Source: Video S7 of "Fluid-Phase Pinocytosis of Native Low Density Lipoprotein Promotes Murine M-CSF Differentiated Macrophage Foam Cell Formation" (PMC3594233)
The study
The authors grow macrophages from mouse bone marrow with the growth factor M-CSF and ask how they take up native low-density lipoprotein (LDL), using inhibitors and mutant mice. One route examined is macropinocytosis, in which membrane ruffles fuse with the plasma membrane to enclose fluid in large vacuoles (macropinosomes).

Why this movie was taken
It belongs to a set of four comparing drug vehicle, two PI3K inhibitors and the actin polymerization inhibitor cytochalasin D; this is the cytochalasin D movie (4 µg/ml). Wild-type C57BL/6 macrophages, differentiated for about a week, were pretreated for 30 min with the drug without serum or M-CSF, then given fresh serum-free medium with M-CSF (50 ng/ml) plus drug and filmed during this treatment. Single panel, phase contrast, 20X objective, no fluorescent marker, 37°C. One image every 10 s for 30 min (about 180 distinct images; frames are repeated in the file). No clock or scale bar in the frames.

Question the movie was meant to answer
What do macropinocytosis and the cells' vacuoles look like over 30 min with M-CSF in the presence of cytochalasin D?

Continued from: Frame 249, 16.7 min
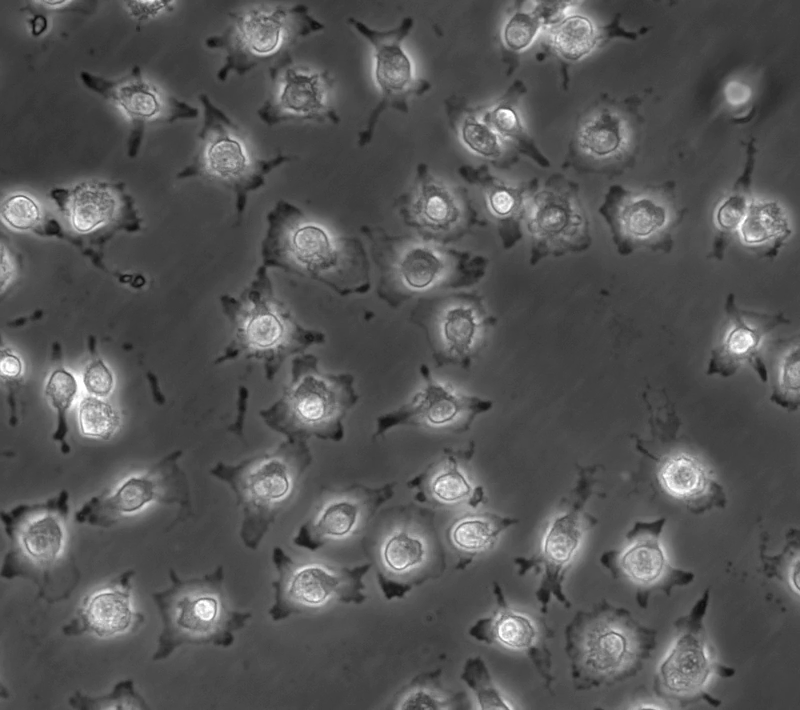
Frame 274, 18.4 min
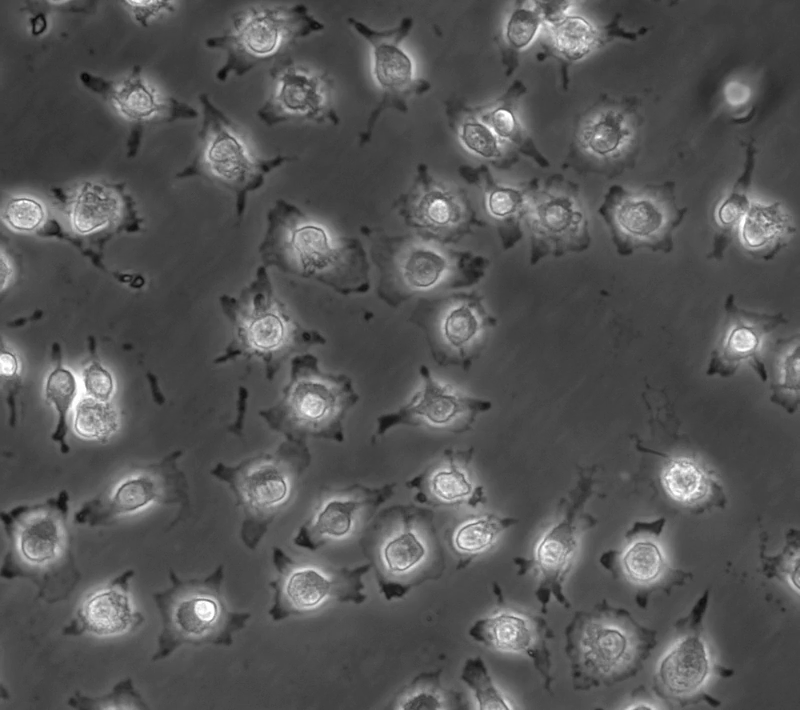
The macrophages' residual cortex keeps shifting tension without restoring a leading edge. The small cell low and right of centre loses its compact, bright body and flattens into granular cytoplasm, with most of the spread in the first minute, while its dark upper arm tip stays anchored. The small bright cell in the upper-central cluster relaxes too. In the broad, round cell below the centre, a dark radial crease appears in the thin sheet from about 17.9 min and the body becomes more angular. Uneven actomyosin pull probably wrinkles this poorly supported sheet; it is not a rising ruffle.

At the upper left, a tapered arm tip rounds into a knob, as expected if membrane tension reshapes an arm with little actin support.

The central spindly cell carries a thin-walled, pale round lobe between two arms throughout, and a longer, folded one on its other side. Both sit outside the dark body and do not move inward, which favours blebs or membrane folds over macropinosomes. The round lobe beside the nucleus in the upper-central cluster also persists. No ruffle closes into a new large vacuole, so M-CSF still produces no visible macropinocytosis.

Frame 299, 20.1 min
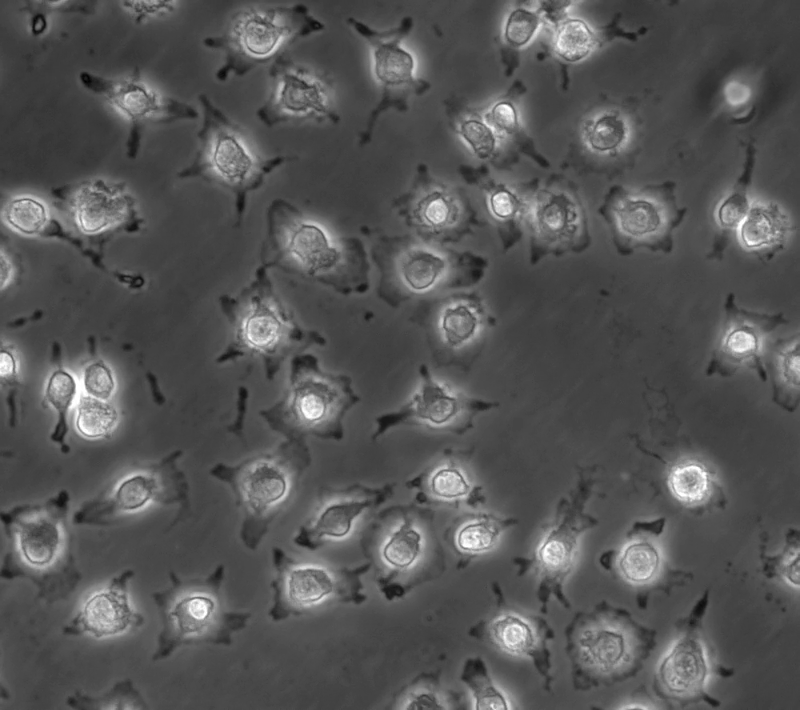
The macrophages' contraction shifts back toward gathering in several cells, while thin sheets and arms stay anchored. The bright cell with the frayed margin on the right, which flattened earlier, draws its granular body into a compact, round mass, and its straight, thin tether becomes fainter and wavier, as if losing tension. The star-shaped cell just left of centre also forms a brighter, smaller core, leaving darker granular cytoplasm beside it. Next to the broad, round cell, its left-hand neighbour does the opposite: its body stretches into a spindle along its two arms.

In the broad cell itself, a small cap bulges gradually from the body toward the crease, probably cytoplasm pushed through a slack patch of cortex. Its dense arm tip opens a loop only near the end, more like folded membrane than a macropinosome because it stays at the margin. In the central spindly cell, dark granular cytoplasm gathers at the base of the upright arm, but the thin-walled lobe beside it remains, still outside the body. A second small, round lobe becomes clear beside the older one in the upper-central cluster. No ruffle visibly closes, and macropinocytosis still appears blocked.

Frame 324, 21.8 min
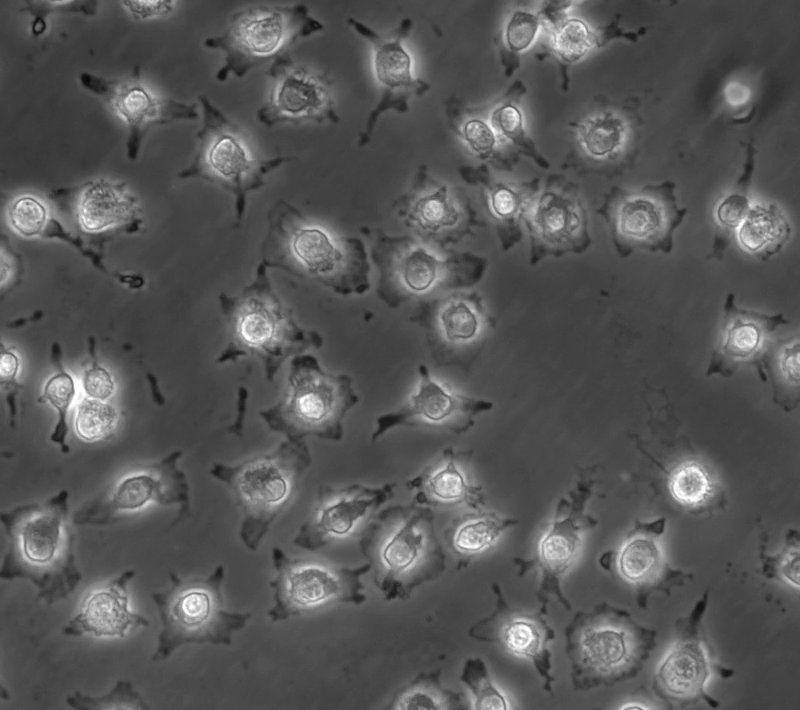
The macrophages' thin margins regain some membrane as folded tips unfold, while their bodies keep trading tension. In the broad, round cell, the loop in the dense arm tip closes quickly, then the knob breaks up and spreads into a ragged, paler edge. Its left-hand neighbour's dark lower tip fades over the same period into a broader thin sheet, as that cell's spindle-shaped body shortens and leaves granular cytoplasm toward the opposite arm. Slackening membrane tension probably lets the folds open; a little residual actin assembly could help. Because the loop is lost at the margin without moving inward, it was not a macropinosome.

The broad cell's cap flattens into dark granular cytoplasm along the crease, as expected of cytoplasm squeezed through a weak cortex. The star-shaped cell low on the left relaxes from a tiny bright core, whereas the small cell low and right of centre gathers again. No ruffle visibly closes and no distinct large phase-lucent vacuole appears, so macropinocytosis still looks blocked.

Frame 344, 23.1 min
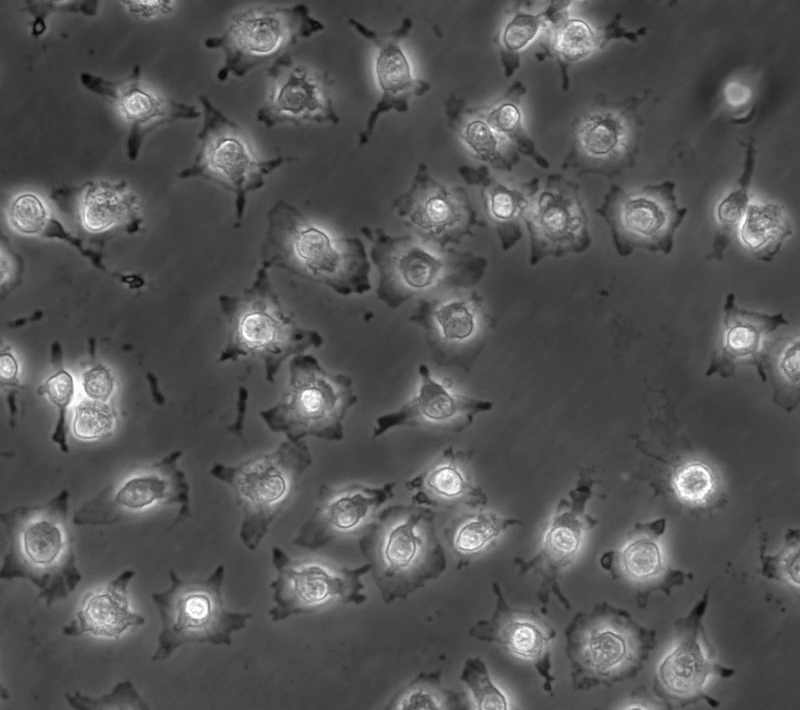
The macrophages can still recover folded margin without building ruffles. The broad, round cell below the centre loses its ragged, dark lower tip within about half a minute: a thin tail briefly remains, then the gap fills into a rounded, pale sheet with only short points along its edge. This continues the unfolding seen earlier. Such a quick, local change probably means stored membrane is released as tension falls and cytoplasm flows in, though some residual actin assembly could help. The dark granular cytoplasm along its crease also pales as the body evens out.

Body tension remains unsynchronised. The broad cell's left-hand neighbour pulls its spindle-shaped body into a rounder one, and the star-shaped cell low on the left becomes compact and very bright again.

The central spindly cell still carries its small, pale round lobe between two arms, now clear of the dark body. It stays at the margin, so it looks more like a persistent bleb or fold than an internalised vacuole. No ruffle visibly closes, and macropinocytosis still appears blocked.

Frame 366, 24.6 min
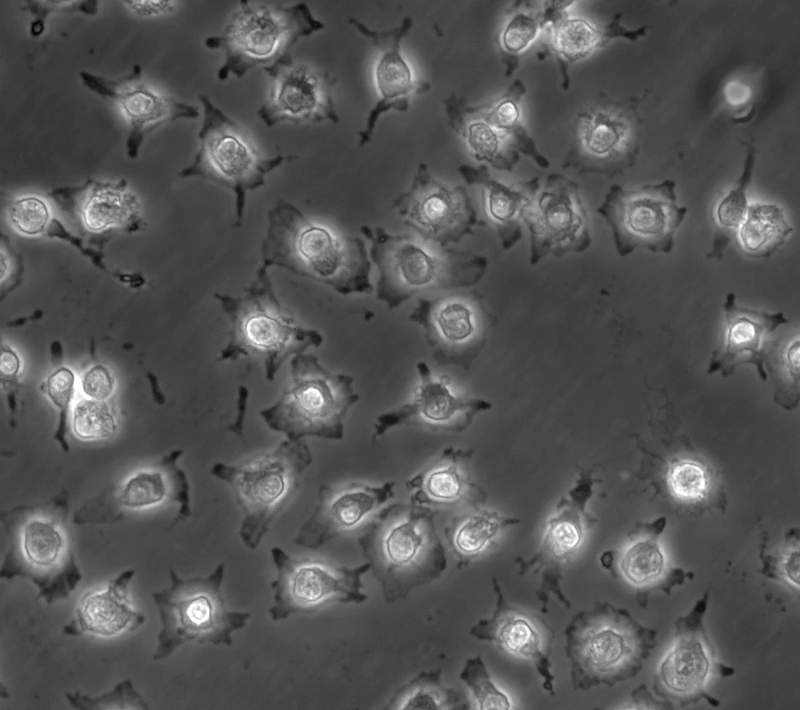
The macrophages' cortical tension keeps switching locally inside anchored footprints, with relaxation and contraction running side by side. The small cell above the broad, round one makes a full cycle: its compact, bright body dims and broadens by about 23.9 min, then gathers and brightens again by 24.5 min. So a body can slacken and contract within about a minute and a half. The bright cell in the upper-central cluster flattens more gradually. Meanwhile the slender cell at lower left draws its spindle-shaped body into a rounder mass near its dark, curved margin, leaving a long thin sheet behind. Residual actomyosin probably still gathers cytoplasm against fixed adhesions, then lets it spread again.

The central spindly cell's body rounds and darkens, while its small round lobe stays between the same arms; from about 24.3 min similar small lobes swell on the other side of the upright arm. Paired bulges at the margin look more like blebs or membrane loops than internalised vacuoles. Nearby, the small cell with a pointed arm briefly shows a pale, rounded patch beside its nucleus around 23.9 min. It shrinks within half a minute as the body reshapes, so a bulge or a transient vacuole is possible. No ruffle closes to form it, and macropinocytosis still appears blocked.

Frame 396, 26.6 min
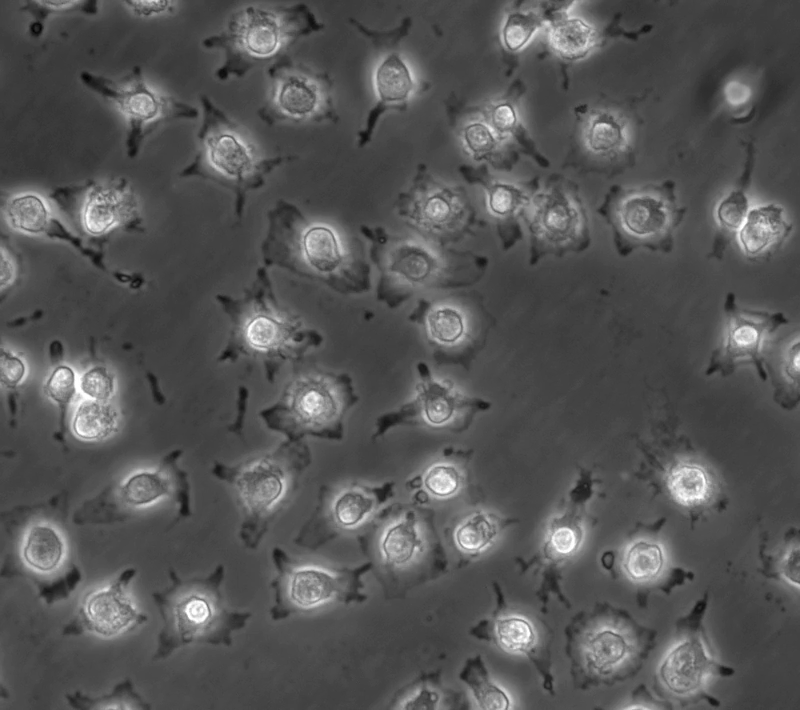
The macrophages' bodies mostly round up over these two minutes, and some folded margins hold as rings instead of ruffling. The cell just above the central spindly one briefly pulls its body into points around 25.5 min, then smooths to a compact oval within about a minute. This is as expected if a local actomyosin pull builds and then lets go. In the central spindly cell, the body clears to show a rounder nucleus with a bright spot inside, while dark granular cytoplasm stays at the base of the upright arm. A round, pale, thin-walled lobe sits on either side of that arm throughout. These lobes neither move inward nor shrink, so they look like lasting blebs with little cortical actin to retract them.

Just above the broad, round cell, a neighbour's folded side margin becomes clearer as two small rings beside its body, while the sheet toward its dark upper tips thins. The rounded cell at lower right also keeps a loop at its edge as its upper arm pales. All these rings stay outside the cell body, favouring swollen or curled membrane tips with little actin support over macropinosomes.

A pale notch beside the broad cell's nucleus, clearest near 25.3 min, is lost as the body reshapes, so it was not a lasting vacuole. No ruffle visibly closes, and macropinocytosis still appears blocked.

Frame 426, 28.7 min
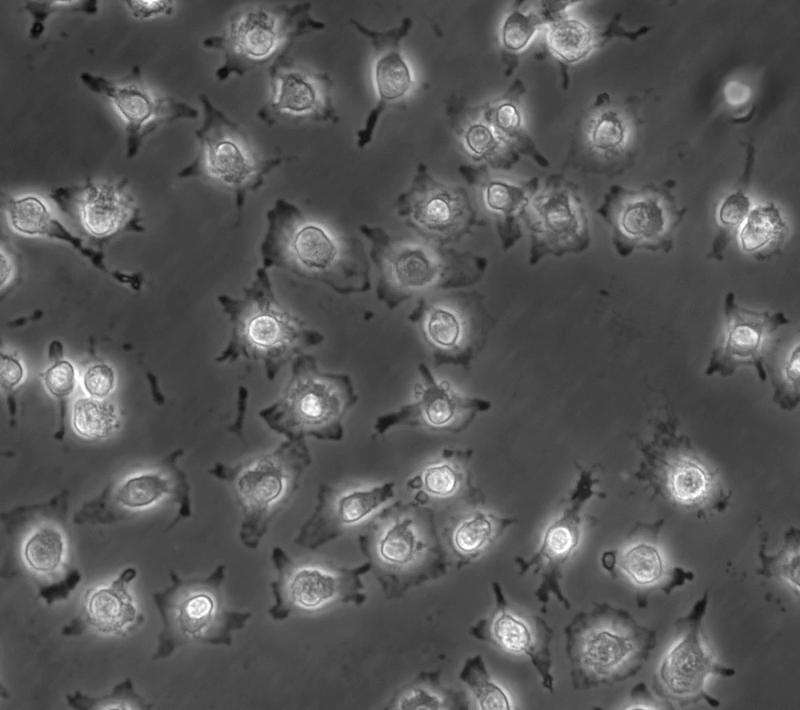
The macrophages end the half hour as they began it, trading cortical tension inside anchored footprints while curled tips fold and unfold. The ragged left-centre cell's hooked side arm closes its gaps over the first minute or so and fills into a blunt, continuous lobe, most likely cytoplasm re-entering folded membrane. The lower-left cell with one upright arm does the opposite: its dark spike swells into a ring that stays at the tip. The rings beside the broad, round cell's upper neighbour, the loop at lower right and the paired lobes on the central spindly cell also stay put, which again argues against macropinosomes.

The star-shaped cell low on the left holds its compact, bright core until late, then broadens, and in the large cell with the square-ended sheet the body shortens and dims. The broad cell's left-hand neighbour instead stretches into a spindle. Uneven actomyosin pull remains the probable cause.

No ruffle visibly closes and no clear large vacuole forms. Near the end of the movie, M-CSF has produced no recognisable macropinocytosis, as expected if it needs actin polymerization, though vesicles too small to resolve here are not excluded.

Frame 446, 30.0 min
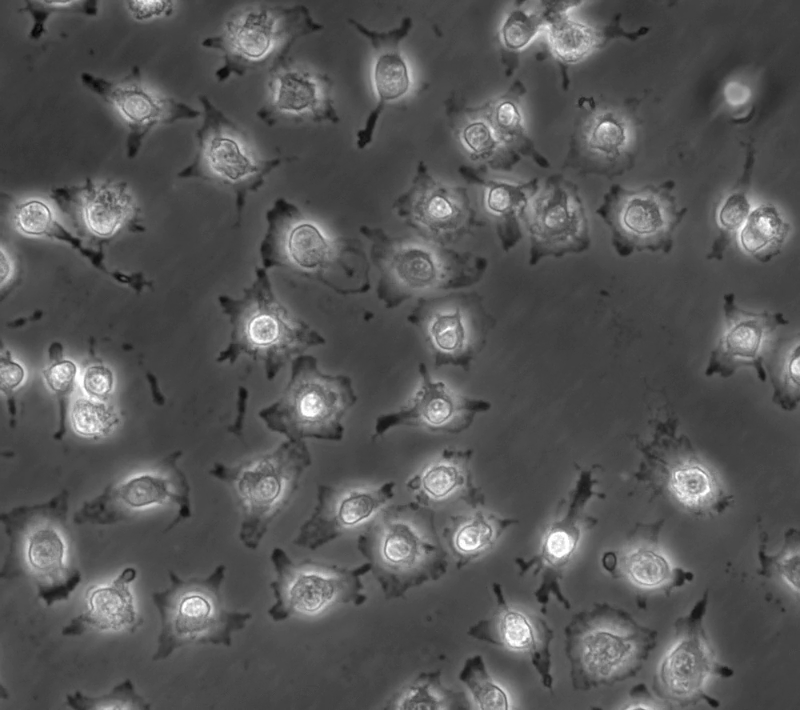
The macrophages finish the half hour still shifting cytoplasm within anchored footprints, with no leading edge rebuilt. The slender cell with ragged arms at both ends gathers into a small, very bright body, while the star-shaped cell low on the left broadens and dims. The broad, round cell's angular body smooths as its dark granular patch pales, and its left-hand neighbour shortens from a spindle to an oval. Uneven actomyosin tension still best explains these opposite changes. In the cell just above the central spindly one, the body draws into an irregular shape crossed by a bright slit, probably a fold or cleft beside the nucleus.

In the large cell with the square-ended sheet, the far sheet pales gradually inside a thin dark contour, probably as cytoplasm drains from it and leaves a folded rim. The contour does not close inward as a ruffle would. At the upper right, a dark marginal knob outside a cell curls through small rings at about 29.2–29.7 min and then opens into an arch. The central spindly cell's upright arm narrows, and from about 29.3 min the lobes beside it contract into small, dark-rimmed beads along its margin.

Over 30 minutes, contraction and membrane folding persist, but no ruffle visibly seals a large vacuole. That supports a need for actin polymerization in M-CSF-driven macropinocytosis, although uptake through vesicles too small to see here remains possible.

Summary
In macrophages, M-CSF receptor signalling normally drives branched actin to raise ruffles that close into cups and pinch off macropinosomes, which move inward and fuse with endolysosomes (PMC4310286). Here cytochalasin D caps the filament barbed ends. From 0.0 min the macrophages already have retracted arms, ragged sheets and heaped central bodies, and their overall footprints change little by 30.0 min. Inside those footprints the bodies repeatedly gather and flatten on separate schedules. The star-shaped cell on the right is compact from 15.4 to about 16.5 min and flatter by 21.8 min, while the slender cell with ragged arms is flattened at 7.1 min and compact and bright at 30.0 min. Residual actomyosin probably pulls cytoplasm inward against persistent adhesions, then slackens.

Weakly supported margins fold and refill. The square-edged cell's striped margin collapses into a corner knob between about 1.7 and 3.4 min, then spreads out again by about 11 min; the ring beside an oval-bodied cell opens into an arm over the same period as that recovery, and the same broad cell's folded lower tip unfolds at about 21–23 min. Pale, round lobes also bulge from several bodies and last for many minutes. The cells therefore remain mechanically active, but none visibly rebuilds a broad ruffling margin.

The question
With cytochalasin D, I saw no ruffle seal into a large phase-lucent vacuole, and large vacuoles did not accumulate over 30 min with M-CSF (compare 0.0, 15.4 and 30.0 min). In the matched vehicle movie, dark, curling ruffles close into grey discs that become large, bright vacuoles within about a minute, beside the nucleus. The same strict count of isolated bright vacuoles finds about 80–140 per field with vehicle and only 1–7 candidates per field here, although the vehicle cells are also more spread and crowded.

The closest candidates here are round lobes, as on the central spindly cell (one from about 3 to 14 min, another from about 16 min) and in the upper-central cluster (from about 11 min). They bulge from the cell body without a curling ruffle, so they are probably blebs or folds; the first shrinks into the perinuclear cytoplasm, so a small vacuole cannot be ruled out. Most conspicuous rings stay at arm tips.

The two movies together answer the visual question clearly: visible macropinocytosis is blocked under the drug. Filming began after pretreatment, and neither small vesicles nor LDL uptake can be seen. Because the drug also retracts the cells, the block may come from losing the whole lamella as well as from failed ruffle closure.

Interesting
1. A rounded cell body at the left edge advances along an existing arm by about 1.3 body diameters in the first 20 min, then nearly stalls, while most footprints stay put. Body translocation may not need new actin-driven protrusion; residual contraction or microtubule motors could power it. The movement is clear, the mechanism a guess. Test with blebbistatin, nocodazole or a dynein inhibitor, with nuclei and microtubules labelled.

2. Bodies gather and relax reversibly, out of step with neighbours: brightness in 24 cells shows almost no average correlation between pairs (about 0.04), and one small cell slackens and re-contracts between 23.1 and 24.5 min. This could reflect local RhoA–myosin or calcium pulses. I am confident of the shape changes, moderately of contraction. Test with myosin and calcium reporters, ROCK inhibition, and a cytoplasmic volume dye to separate thickening from focus.

3. Round lobes persist for ten minutes or more, whereas blebs in other cells can retract within about a minute, a step thought to need a new cortex inside the bleb (PMC4632591). Capped filaments may leave them unable to retract. I am moderately sure. Test with a membrane dye, an actin reporter and drug washout, with fluid-phase dextran to tell open lobes from sealed vacuoles.

4. Ring-like tips refill into arms or sheets, so some apparently detached remnants may be tethered membrane reserves. I am moderately sure. Photobleaching a cytoplasmic dye would test continuity.

